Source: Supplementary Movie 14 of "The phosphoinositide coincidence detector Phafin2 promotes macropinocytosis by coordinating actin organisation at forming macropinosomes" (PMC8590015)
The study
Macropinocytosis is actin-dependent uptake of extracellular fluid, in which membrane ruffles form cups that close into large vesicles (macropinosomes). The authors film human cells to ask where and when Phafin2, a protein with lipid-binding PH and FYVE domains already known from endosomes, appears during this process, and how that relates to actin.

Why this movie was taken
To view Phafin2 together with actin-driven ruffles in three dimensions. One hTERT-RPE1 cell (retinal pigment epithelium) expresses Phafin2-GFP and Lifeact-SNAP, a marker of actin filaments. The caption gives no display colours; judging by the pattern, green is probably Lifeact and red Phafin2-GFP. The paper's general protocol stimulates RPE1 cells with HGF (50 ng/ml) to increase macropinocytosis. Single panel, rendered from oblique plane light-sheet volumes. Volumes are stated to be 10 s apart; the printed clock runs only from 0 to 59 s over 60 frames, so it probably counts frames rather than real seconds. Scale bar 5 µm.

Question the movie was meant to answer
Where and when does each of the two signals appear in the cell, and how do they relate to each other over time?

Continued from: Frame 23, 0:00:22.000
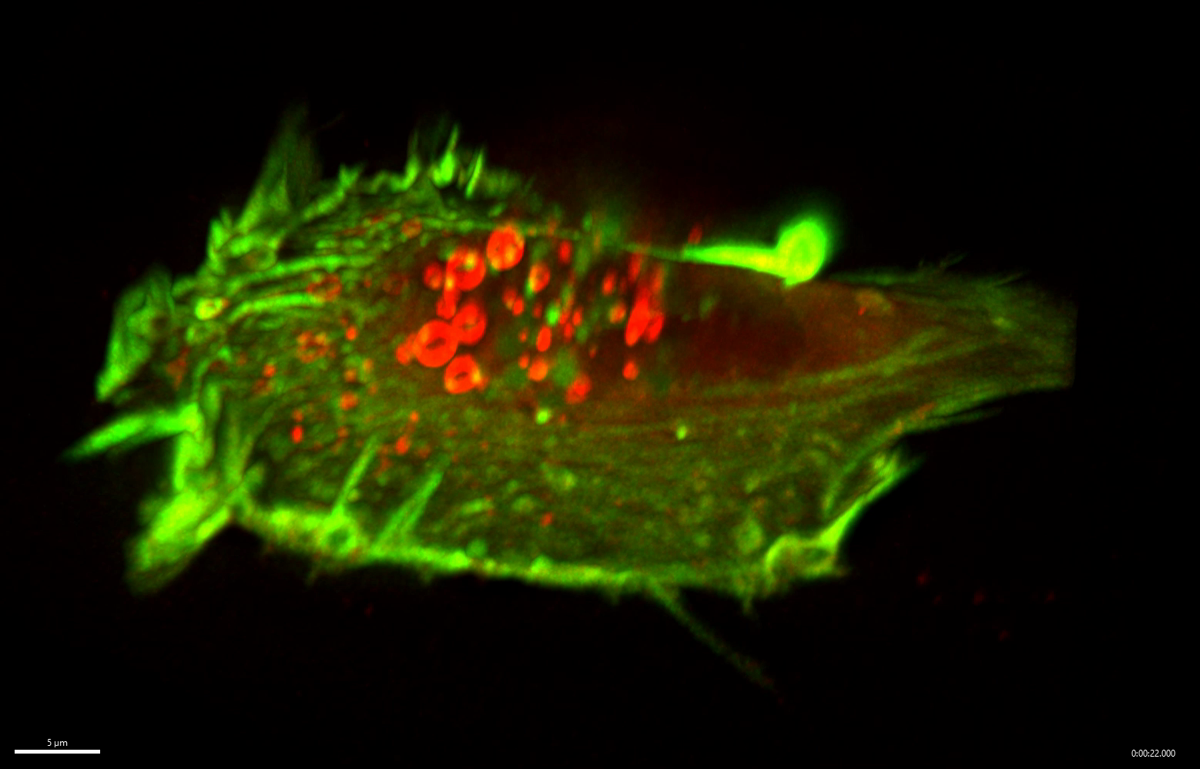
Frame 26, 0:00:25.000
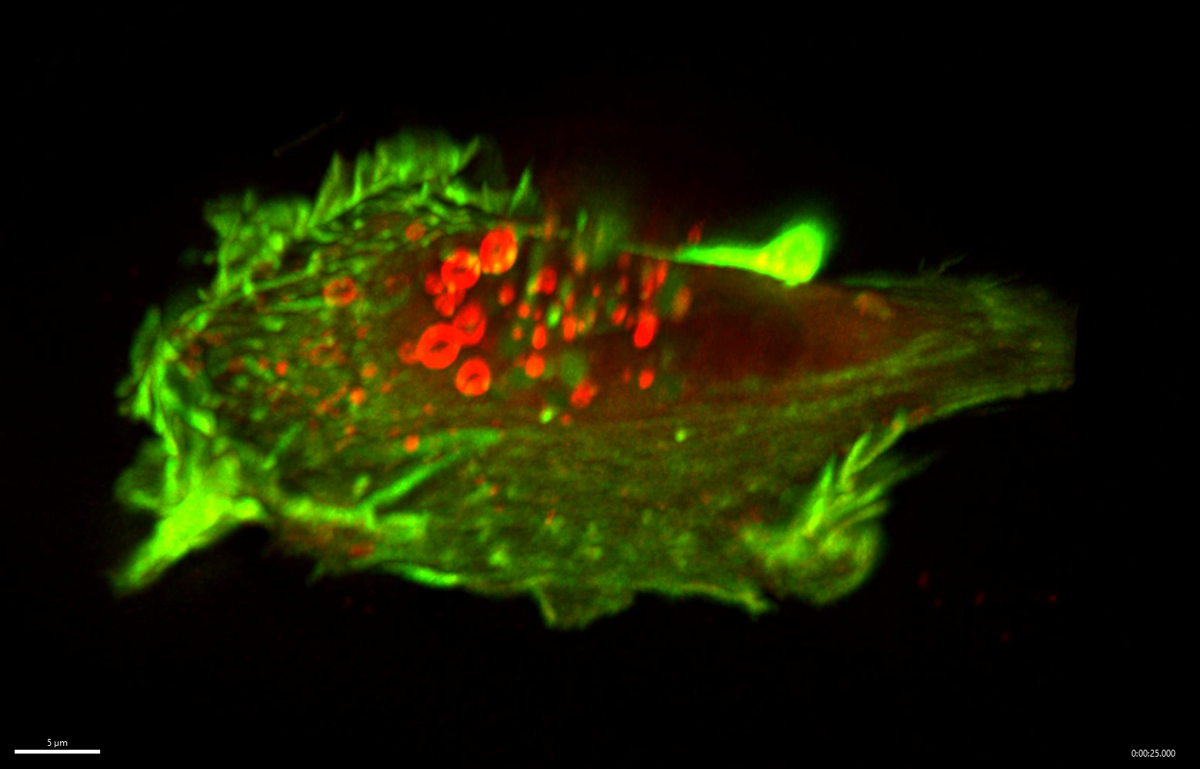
The cell shifts its ruffling to new sites while a young Phafin2 compartment rounds up behind the front. In about 30 s at the stated interval, the broad-end blades fold into a narrow ridge as the upper flank raises ribbed sheets and a rounded fan spreads at the far lower corner. The lower rim thins into a low lamella.

Neither earlier cup candidate leaves a traceable vesicle. The Lifeact ring near the front loses its Phafin2 overlap before the ring itself vanishes, which weakens the case for recruitment at closure. The lower-rim loop collapses into a bar; faint Phafin2 patches appear just outside it, but their origin is unclear.

The better case is a crumpled Phafin2 outline near the upper ruffles, which can be followed back to clock 8 and stayed faint for nearly two minutes. It now becomes a clear, round ring nearly 2 µm wide and moves about 1 µm inward as the adjoining actin strand thins, as expected if a macropinosome relaxes and matures once actin stops squeezing it. The beaded ring dims by about a third but keeps its outline, so Phafin2 loading is not steady on every compartment. The large vesicles keep their coats.

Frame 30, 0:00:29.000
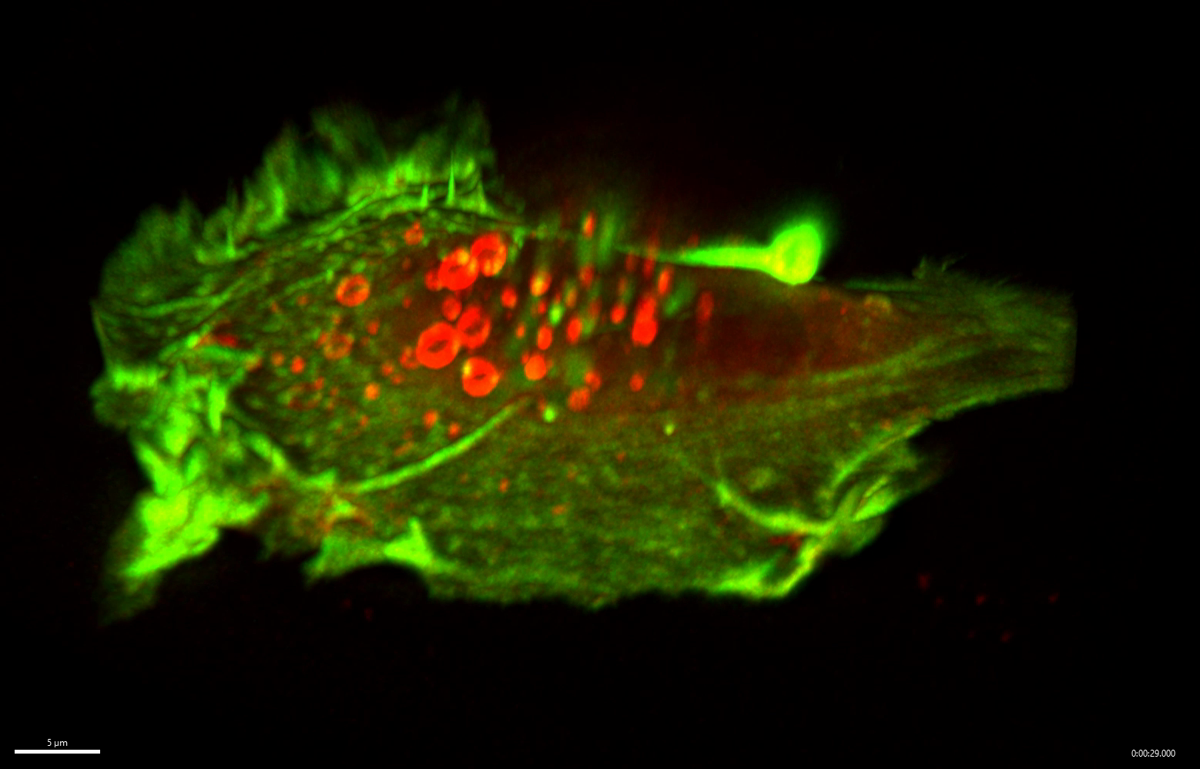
The cell swaps ruffling sites again while Phafin2 turns up beside folding actin. Over about 40 s at the stated interval, the upper flank pushes out a nearly continuous ribbed sheet reaching 4-5 µm. The far lower corner's fan spreads, then collapses within the last volume into crossed Lifeact-rich ridges, and two straight bundles near the lower front merge into one long, curved ridge, probably a folded sheet.

Phafin2 gathers most clearly just outside that ridge, where the lower-rim loop collapsed earlier. The faint patches there grow within two volumes into an area about 5 µm long with ring-like outlines, while Lifeact over it thins. Several new compartments may lie crowded there, but no single cup closure leads to them. At the base of the corner fan, faint Phafin2 becomes a compact patch between the collapsing ridges, and a flat patch forms just behind the front and persists for several volumes. Both could be compartments squeezed by actin soon after uptake.

The young round vesicle holds its shape as its Phafin2 ring sharpens, supporting maturation. The beaded outline persists and regains Phafin2 by the last volume, so it may be maturing more slowly. The large vesicles keep their coats.

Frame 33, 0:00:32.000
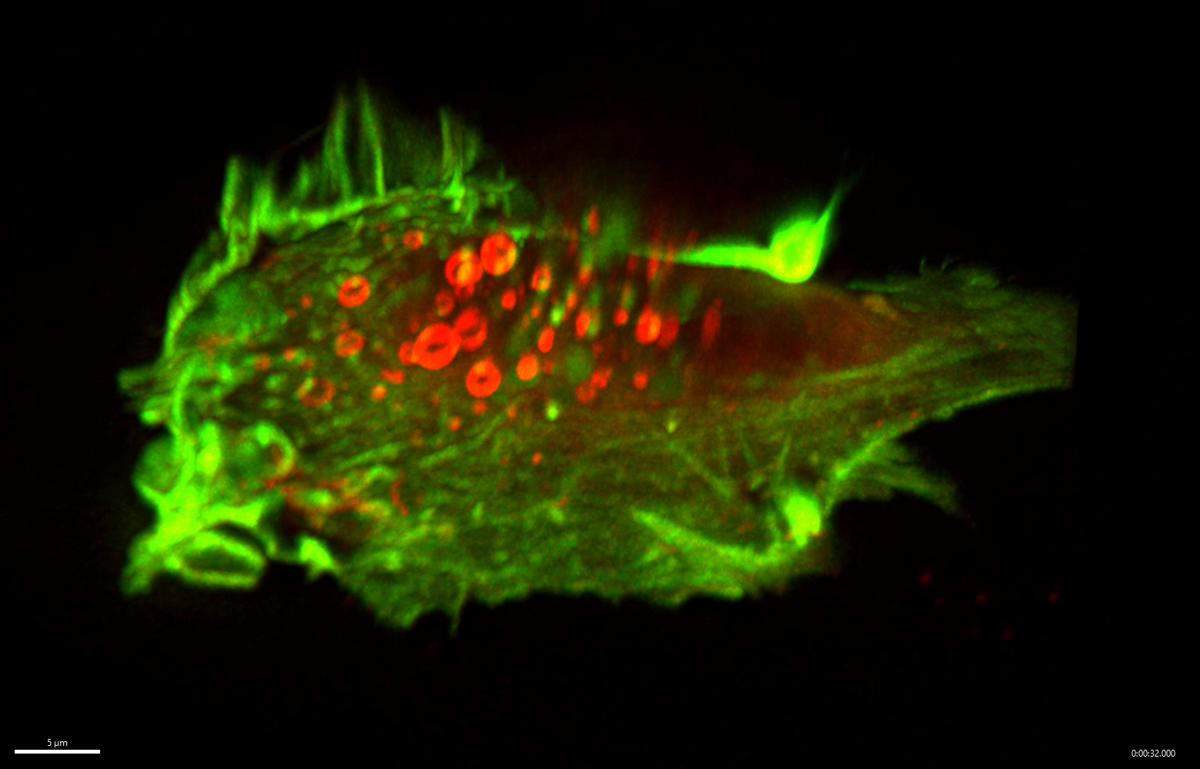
The cell concentrates cup building at the broad end while two faint Phafin2 compartments mature behind it. Over about 30 s at the stated interval, a Lifeact ring beside the front widens into a round loop roughly 4 µm across, and in the last volume a larger oval loop opens at the lower corner. Both are strong cup candidates. The oval one carries no clear Phafin2; the round one gains flecks along one side, but Phafin2 strands run right behind it, so recruitment and overlap cannot be separated.

The beaded outline now rounds into a clear ring about 1.7 µm wide, and its neighbour sharpens too, with only spots of Lifeact alongside. This supports gradual Phafin2 loading as compartments relax.

Other structures do not last. The long curved ridge dissolves, and the patch near it unravels into branched strands, resembling a tubulating or crumpled compartment. The far-corner patch vanishes within one volume and the flat patch behind the front thins, weakening my reading of both as new macropinosomes. The large vesicles keep their coats.

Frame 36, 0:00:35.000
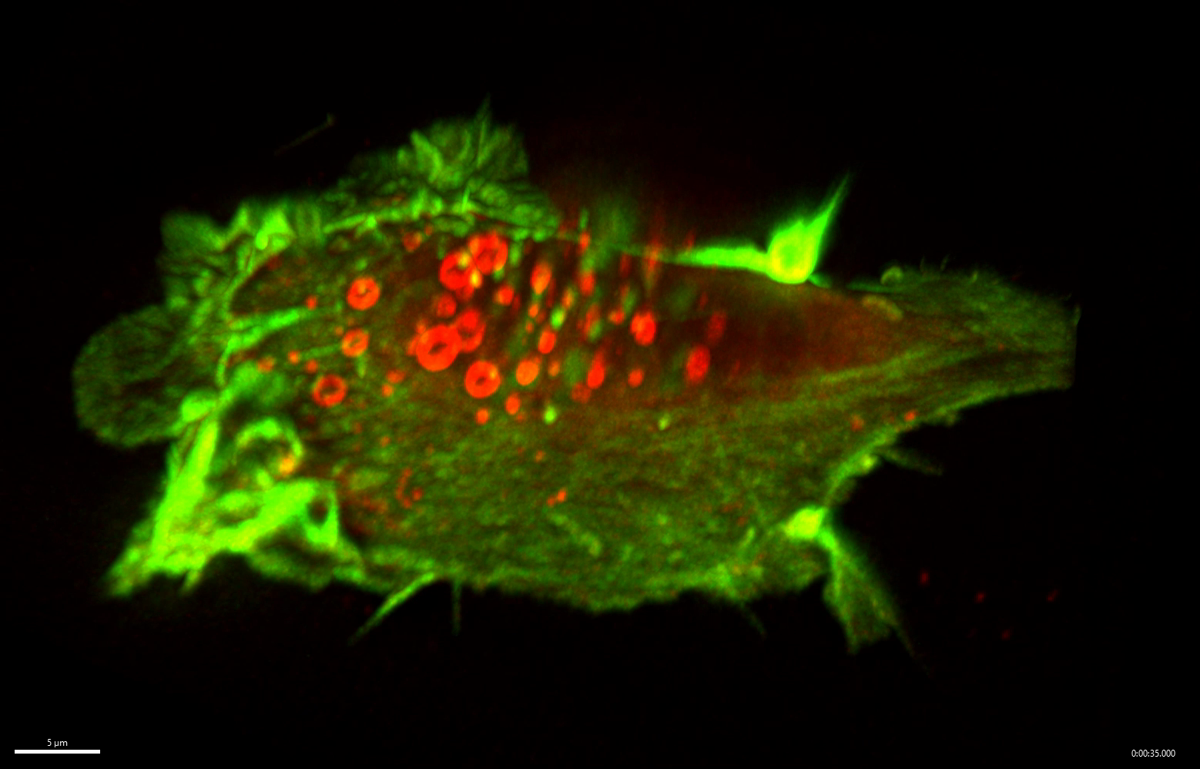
The cell collapses its upper-flank sheets and opens a new protrusion at the broad end, while two young compartments gain stronger Phafin2 coats. Over about 30 s at the stated interval, the tall ribbed sheets fold into low, crumpled ruffles. A thin, rounded lamella grows through successive volumes to about 4 µm beyond the old margin, probably by branched-actin assembly, and carries no evident Phafin2.

The oval loop disappears into a solid Lifeact mass within one volume, leaving no Phafin2 vesicle. The round loop keeps its arch and tightens somewhat, and the Phafin2 flecks on its inward side condense into a bright spot where both signals overlap. As the strands behind it fade, a neighbour lying across it becomes less likely, so local recruitment at the cup gains support; a small endosome docked there would look similar.

The formerly beaded compartment now has a bright, smooth ring and hardly moves. Its neighbour, nearer the cup, changes more: its Phafin2 coat strengthens by about two-thirds as it moves roughly 0.7 µm inward, further evidence of Phafin2 loading after most actin has gone. The large vesicles keep their coats.

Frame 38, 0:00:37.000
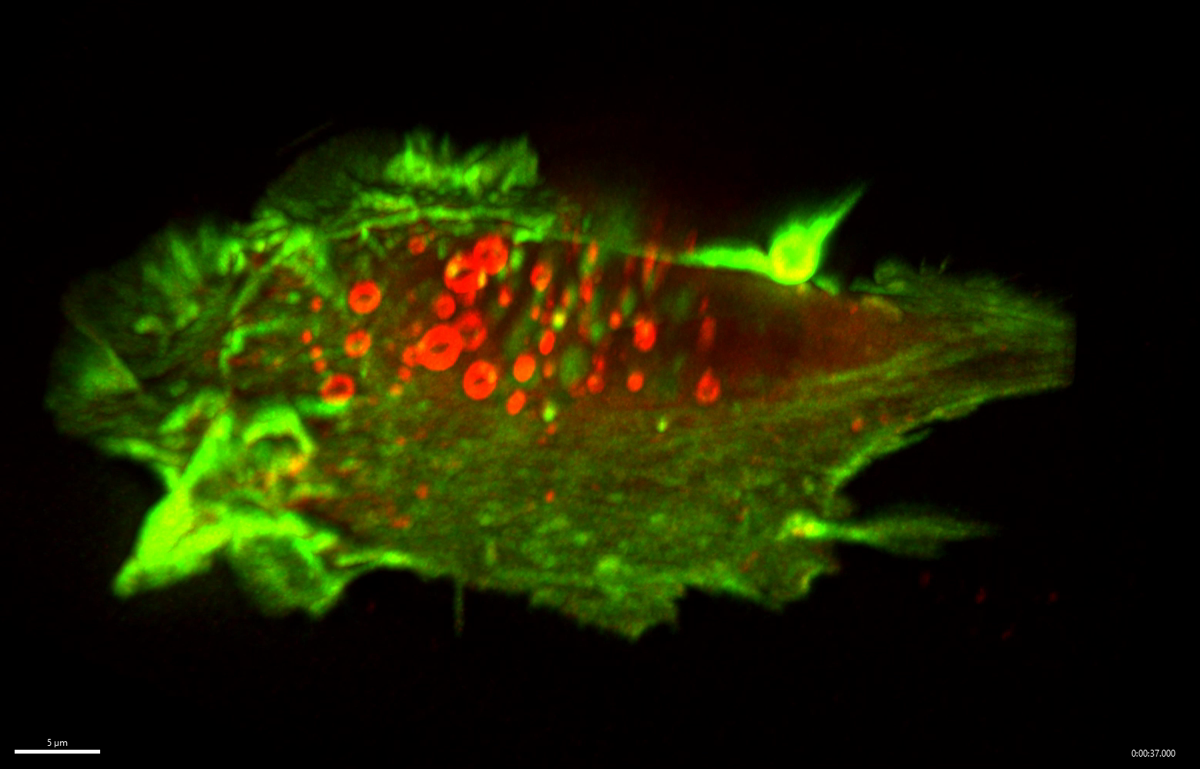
The cell keeps driving its broad end forward, while the best cup candidate holds its Phafin2 without visibly sealing. In about 20 s at the stated interval, the rounded lamella advances nearly 2 µm and broadens into the neighbouring ruffles, probably by sustained branched-actin assembly. A sharp crease then crosses its outer part, suggesting it is starting to fold, still without evident Phafin2.

At the round loop, the Lifeact arch persists and the spot of overlapping Phafin2 stays on its inward side in every volume, then becomes more diffuse. Its persistence favours local recruitment over a passing endosome, but no Phafin2 ring encloses the hollow, so closure remains unproven. Nearby, a smaller Lifeact-walled hollow is lost as a rounded sheet spreads beyond the margin, leaving no coated vesicle; it was probably a fold that opened.

The young coated compartments keep their rings. One moves about 0.5 µm inward, with Lifeact along its edge in the last volume, so renewed contact with actin does not strip its Phafin2.

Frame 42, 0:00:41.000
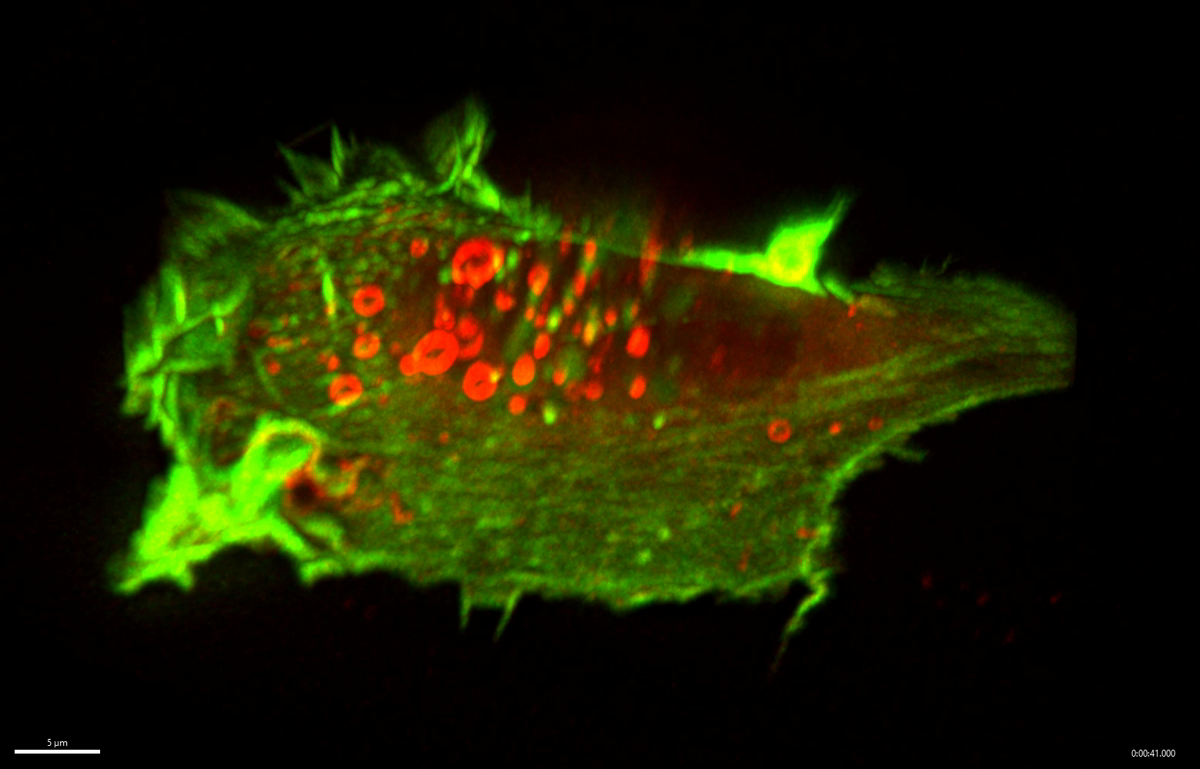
The cell gives its strongest evidence yet that Phafin2 arrives on compartments still wrapped in actin. Within a single volume near the end of this interval, Phafin2 spreads from its inward spot along the whole arch of the round Lifeact loop, whose actin is still dense. In RPE-1 cells generally, Phafin2 binds new macropinosomes directly after scission (PMC8325962), so this loop may just have sealed, though closure is not resolved here. At the loop's inward foot, Phafin2 also forms a nearly complete coat about 2 µm across around a smaller dark lumen, with ruffle actin against its outer side. Behind the front, a curled Lifeact fold gives way to a faint Phafin2 outline that widens as local actin thins, suggesting the same order. The branched Phafin2 structures alongside could be crumpled macropinosomes or tubular endosomes.

Meanwhile, the lamella folds back, and the margin withdraws about 3-4 µm in about 40 s at the stated interval.

Deeper in, two large coated vesicles elongate together and resolve into one ring, probably by fusion, although stacking in depth could mimic this. Another vesicle travels about 5 µm toward the narrow end, too steadily for drift and probably along microtubules, keeping its Phafin2.

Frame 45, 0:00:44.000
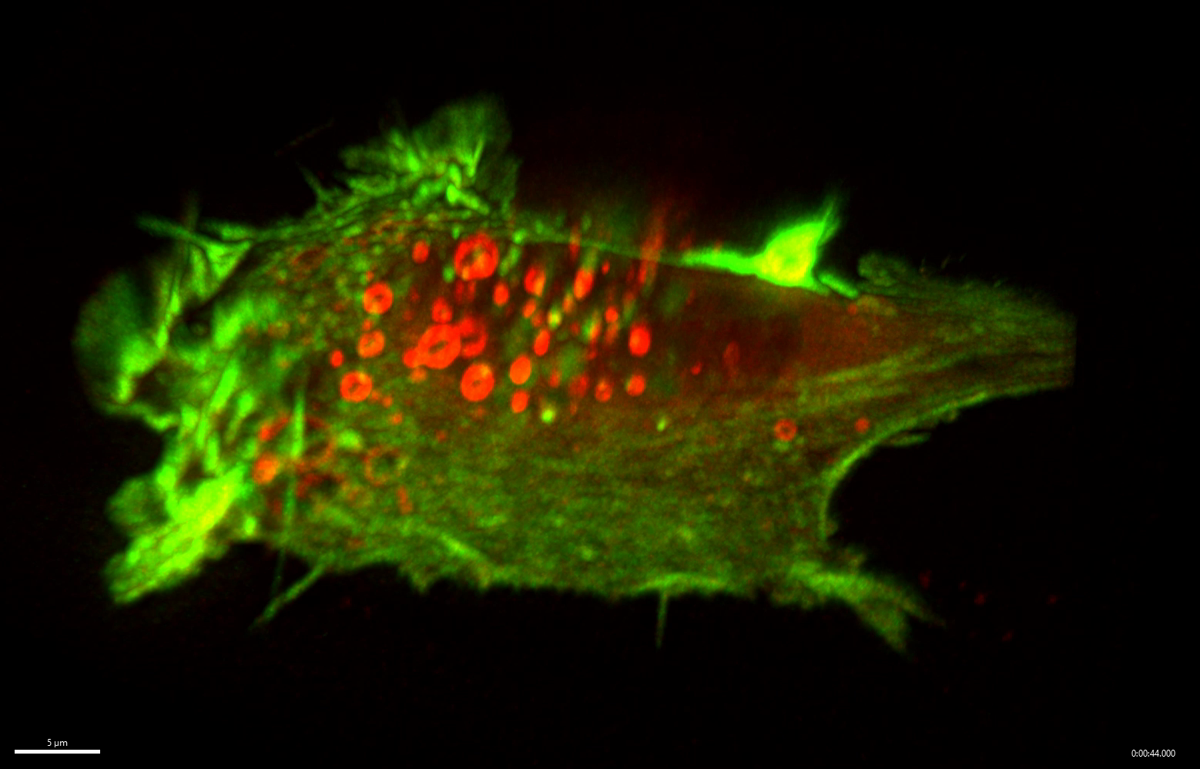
The best cup now hands over from actin to Phafin2. In about 30 s at the stated interval, the Phafin2 arch extends until it rings almost the whole former loop, roughly 4.5 by 3 µm, with bright patches on its ruffle side. Lifeact along that rim falls by more than half and clears from the lumen, except for one strand lying across it. This supports recruitment to a newly internalized macropinosome as its actin is dismantled. The nearly unbroken ring suggests that it has sealed, though closure itself remains unresolved. The smaller dark lumen at its foot collapses into an irregular outline, so not every coated compartment rounds up at once. Just inward, a crumpled neighbour rounds into a faint ring about 2 µm wide.

Meanwhile, the broad-end actin breaks into small blades, while a rounded sheet pushes out beyond them and fans spread on the upper flank and far lower corner. These carry no evident Phafin2. Deeper vesicles keep their coats, and the outlying traveller slows.

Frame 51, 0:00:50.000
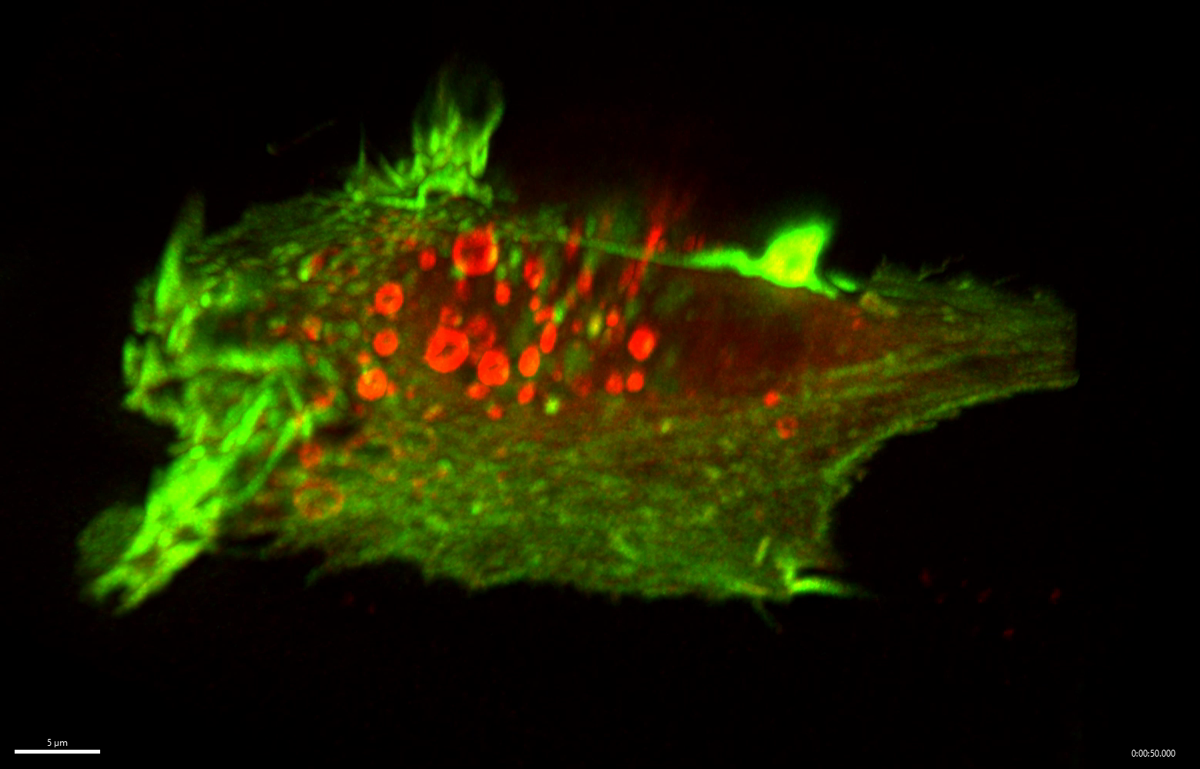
The new macropinosome loses much of its first Phafin2 coat without collapsing. Over about 60 s at the stated interval, Phafin2 along the rim of the 4 µm compartment weakens by about half and breaks into patches, brightest on its ruffle side. Its dark lumen persists from volume to volume and drifts about 2.5 µm inward, although an overlying Lifeact blade partly hides it late on. The smaller inward neighbour dims by over a third as it moves a similar distance. A transient first coat fits the two-phase binding reported for Phafin2 in RPE-1 cells (PMC8325962); a change in membrane lipids could cause the loss, but nothing here reports lipids.

Below the persistent bright patch, another irregular outline becomes a nearly round ring about 2.5 µm wide and holds that shape for several volumes.

Nearer the upper flank, a bright Lifeact patch appears against one side of an existing faint Phafin2 compartment, then weakens. Actin can therefore lie beside a compartment after Phafin2 arrives, though overlap in depth is possible.

At the broad end, the lamella retracts about 3 µm and the ruffles enclose a 4-5 µm hollow, whose Lifeact walls collapse inward without clear Phafin2 lining. Most deeper vesicles keep their coats, but one of the long-touching pair fades, through loss of Phafin2 or movement beneath its neighbours.

